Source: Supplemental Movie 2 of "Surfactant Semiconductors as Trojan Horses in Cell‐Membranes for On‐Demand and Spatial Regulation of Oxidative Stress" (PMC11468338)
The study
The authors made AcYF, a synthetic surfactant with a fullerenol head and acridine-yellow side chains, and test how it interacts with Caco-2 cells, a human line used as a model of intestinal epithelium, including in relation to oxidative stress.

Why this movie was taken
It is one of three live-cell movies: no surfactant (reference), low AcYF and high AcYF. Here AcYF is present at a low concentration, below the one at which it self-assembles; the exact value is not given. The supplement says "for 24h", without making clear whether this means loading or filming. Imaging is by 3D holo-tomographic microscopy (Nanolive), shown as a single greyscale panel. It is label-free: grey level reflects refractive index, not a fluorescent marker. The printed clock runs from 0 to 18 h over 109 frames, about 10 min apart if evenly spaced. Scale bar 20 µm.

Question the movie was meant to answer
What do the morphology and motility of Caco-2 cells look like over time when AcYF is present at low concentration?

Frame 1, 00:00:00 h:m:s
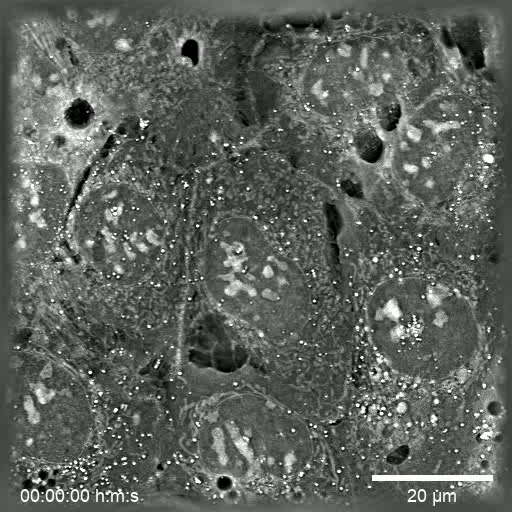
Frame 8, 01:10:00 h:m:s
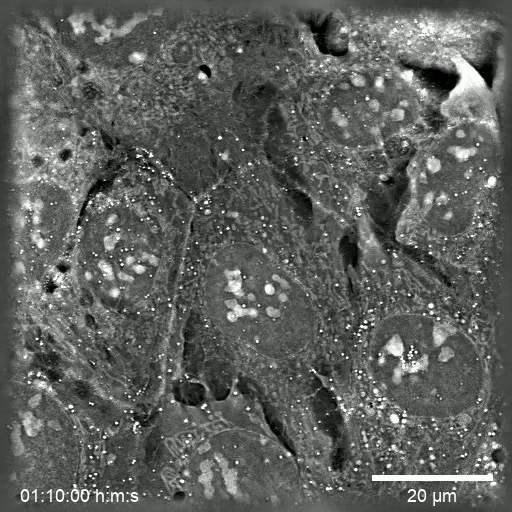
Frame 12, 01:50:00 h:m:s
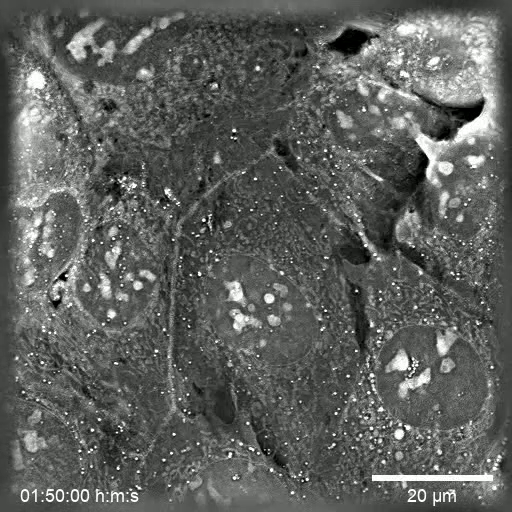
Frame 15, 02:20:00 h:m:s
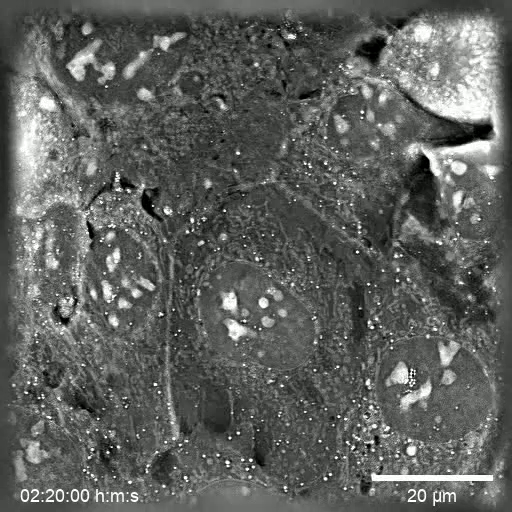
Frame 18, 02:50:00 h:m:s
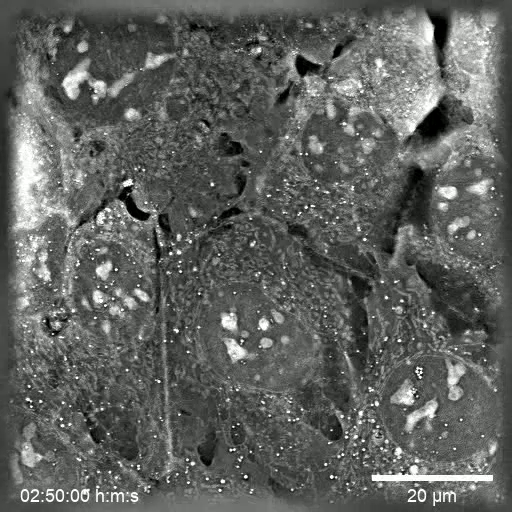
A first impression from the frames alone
Nucleoli round up and compact in two adjoining cells while a nearby nucleus keeps branched nucleoli. Seen: irregular, many-armed nucleoli become compact, smooth, very refractile bodies, mostly by frame 20 and clearly by frame 40. The notes give mean solidity of 0.70 to 0.94 in the central cell and 0.75 to 0.91 in the left neighbour. The large upper-left nucleus keeps horseshoe and forked nucleoli. Known: rounding and compaction can accompany reduced RNA polymerase I activity, and several acridine-type DNA binders disturb rRNA synthesis. Inference: the acridine-yellow chains of AcYF make mild nucleolar stress worth testing, with a dose that differs between cells. Rival: the two cells share a long straight seam and change together, so they could be recent sisters whose nucleoli are maturing in G1.

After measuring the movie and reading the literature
Nucleoli round up, in one untreated nucleus too
In gut-type human cells the branched ribosome factories of two nuclei drew in over hours into smooth round drops, but one of four measured nuclei in the untreated movie did much the same, so the change cannot be put down to the surfactant and most resembles slow rounding of liquid-like drops.

Nucleoli are the liquid-like bodies in which cells make ribosomes. The first reader saw those of two adjoining Caco-2 cells, filmed with low AcYF, turn from branched to round and suggested mild nucleolar stress from the acridine-yellow chains. The tests that would decide the cause (rRNA synthesis, nucleolar-layer markers, cell-cycle stage, replicate movies) cannot be run on these files.

The rounding is real in 2 of 8 measured nuclei. In the central cell solidity rises from 0.77 to 0.96 and circularity from 0.56 to 0.94; the left neighbour rises from 0.90 to 0.97 and from 0.77 to 0.99. Most of the central change comes in two hours. Lobes can be followed as they retract, and blur or threshold does not produce it. Whether nucleoli shrink depends on the threshold.

A third nucleus, on the right, rounds by eye, though its spoiled mask does not show it. The contrast nucleus does keep branched bodies; its smaller ones look smoother in places but measure no net rise. One nucleus is round on entering the field and another still irregular at 18 h.

The key comparison is the movie without AcYF. There 1 of 4 nuclei does the same in 3.3 h: its free nucleoli climb from circularity 0.76 to 0.96 while a horseshoe at the nuclear edge persists. Leaving out that horseshoe was decided after seeing it; with it, solidity rises only from 0.87 to 0.89, and the other three nuclei change little or erratically. In the high-AcYF movie 0 of 2 nuclei round. Counts of 2/8, 1/4 and 0/2, one movie each, can neither show nor exclude a dose effect, but they give it no support. The paper's fluorescence places AcYF in vesicles around the nucleus.

The sister-cell idea is untestable, as no division of these cells is filmed; one daughter filmed after division at high dose does not round comparably. Light or culture conditions cannot be excluded.

The simplest account is known physics: human nucleolar fusion takes hours to end in a round body, at any point of the cell cycle, and chromatin anchoring favours irregular shapes. Pol I inhibitors act within about 15-60 min. That this explains these cells is inference.

I found no mention of nucleoli in the passages read of the paper or in its supplements. The observation is sound for two nuclei, the drug reading is not supported, and the remaining biology is largely known.

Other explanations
1) AcYF/acridine nucleolar stress (about 8%). Decisive test (EU, UBF/fibrillarin, dose series) cannot be run. For: DNA intercalators round nucleoli; a 9-anilinoacridine inhibits Pol I (abstract); low-dose nuclei C and L round more completely than whole-nucleus reference values. Against: 1 of 4 untreated nuclei rounds its free bodies; 0 of 2 high-AcYF nuclei round, P going 0.81, best 0.88, end 0.73; AcYF green lies in perinuclear vesicles and is not seen in nuclei; Pol I inhibition rounds nucleoli within 15-60 min; one nucleus still irregular at 18 h.
2) Recent sisters maturing in G1 (about 12%). Not testable: their division is not filmed. For: adjoining, long seam, similar timing. Against: one daughter filmed dividing in the high-dose movie (around frames 56-72) goes circularity 0.81, 0.70, 0.74, 0.79, 0.79 over roughly 3-9 h, no comparable rounding; but n = 1 and another dose.
3) Imaging conditions: light, heat, medium, or light acting on AcYF (about 12%). No unexposed field exists to test it. For: begins with filming, also in 1 reference nucleus; bright-spot count falls 334 to 151. Against: no rounding in 0 of 2 high-dose nuclei over up to 287 frames; X round on entry; late upper-left nucleus irregular after hours in view.
4) Focus or display change (about 3%). Against: bodies followed continuously, blur and threshold controls. Only one slice available.

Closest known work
Nearest, opened at passages: PMC6879204, human nucleolar coalescence takes hours until the fused body rounds, at any cell-cycle time. Same: process and time scale. Differs: HeLa, fluorescent markers, pair fusion. Left as new: only that it is visible label-free in Caco-2, with rising contrast and one branched body left behind in single nuclei; not a new principle.
PMC13144362 (passages): Ki-67 and chromatin anchoring keep nucleoli irregular; holotomography of HeLa. Same: imaging mode, shape readout. Differs: depletion, not spontaneous.
PMC9385865 (passages): CX-5461 gives compact round nucleoli after 15-20 min; untreated shapes did not change substantially in 1 h. Differs: faster, drug-driven.
PMC10723795 (passages): intercalators give rounding, shrinkage, caps.
PMC6679011 (passages): refractive-index tomography; transcription block reduces nucleolar volume.
PMC13627690 (abstract only): a 9-anilinoacridine inhibits Pol I.

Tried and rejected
Blur, threshold and display artefact: rejected for shape, but loss of area is threshold-dependent and no longer claimed. Automatic measurement of R: mask spoiled by droplets and scale bar; it reads as a fall, only the visual reading goes the other way. Smoothing of H's smaller bodies: looked convincing by eye but no net rise in a check, so not counted. Reference N2-N4: slight or variable changes, some N4 masks include cytoplasm. High-dose P at 4.5 and 6 MAD: solidity rises 0.924 to 0.959 at 4.5 MAD on a mask that shrinks to 82 px, and none is left at 6 MAD; at Otsu and 3 MAD it falls (0.855 to 0.788, 0.921 to 0.886), images agree with lobed. Time in the illuminated field as predictor: two counterexamples. Bright-spot loss as a treatment sign: field content changes by migration, so not pursued.

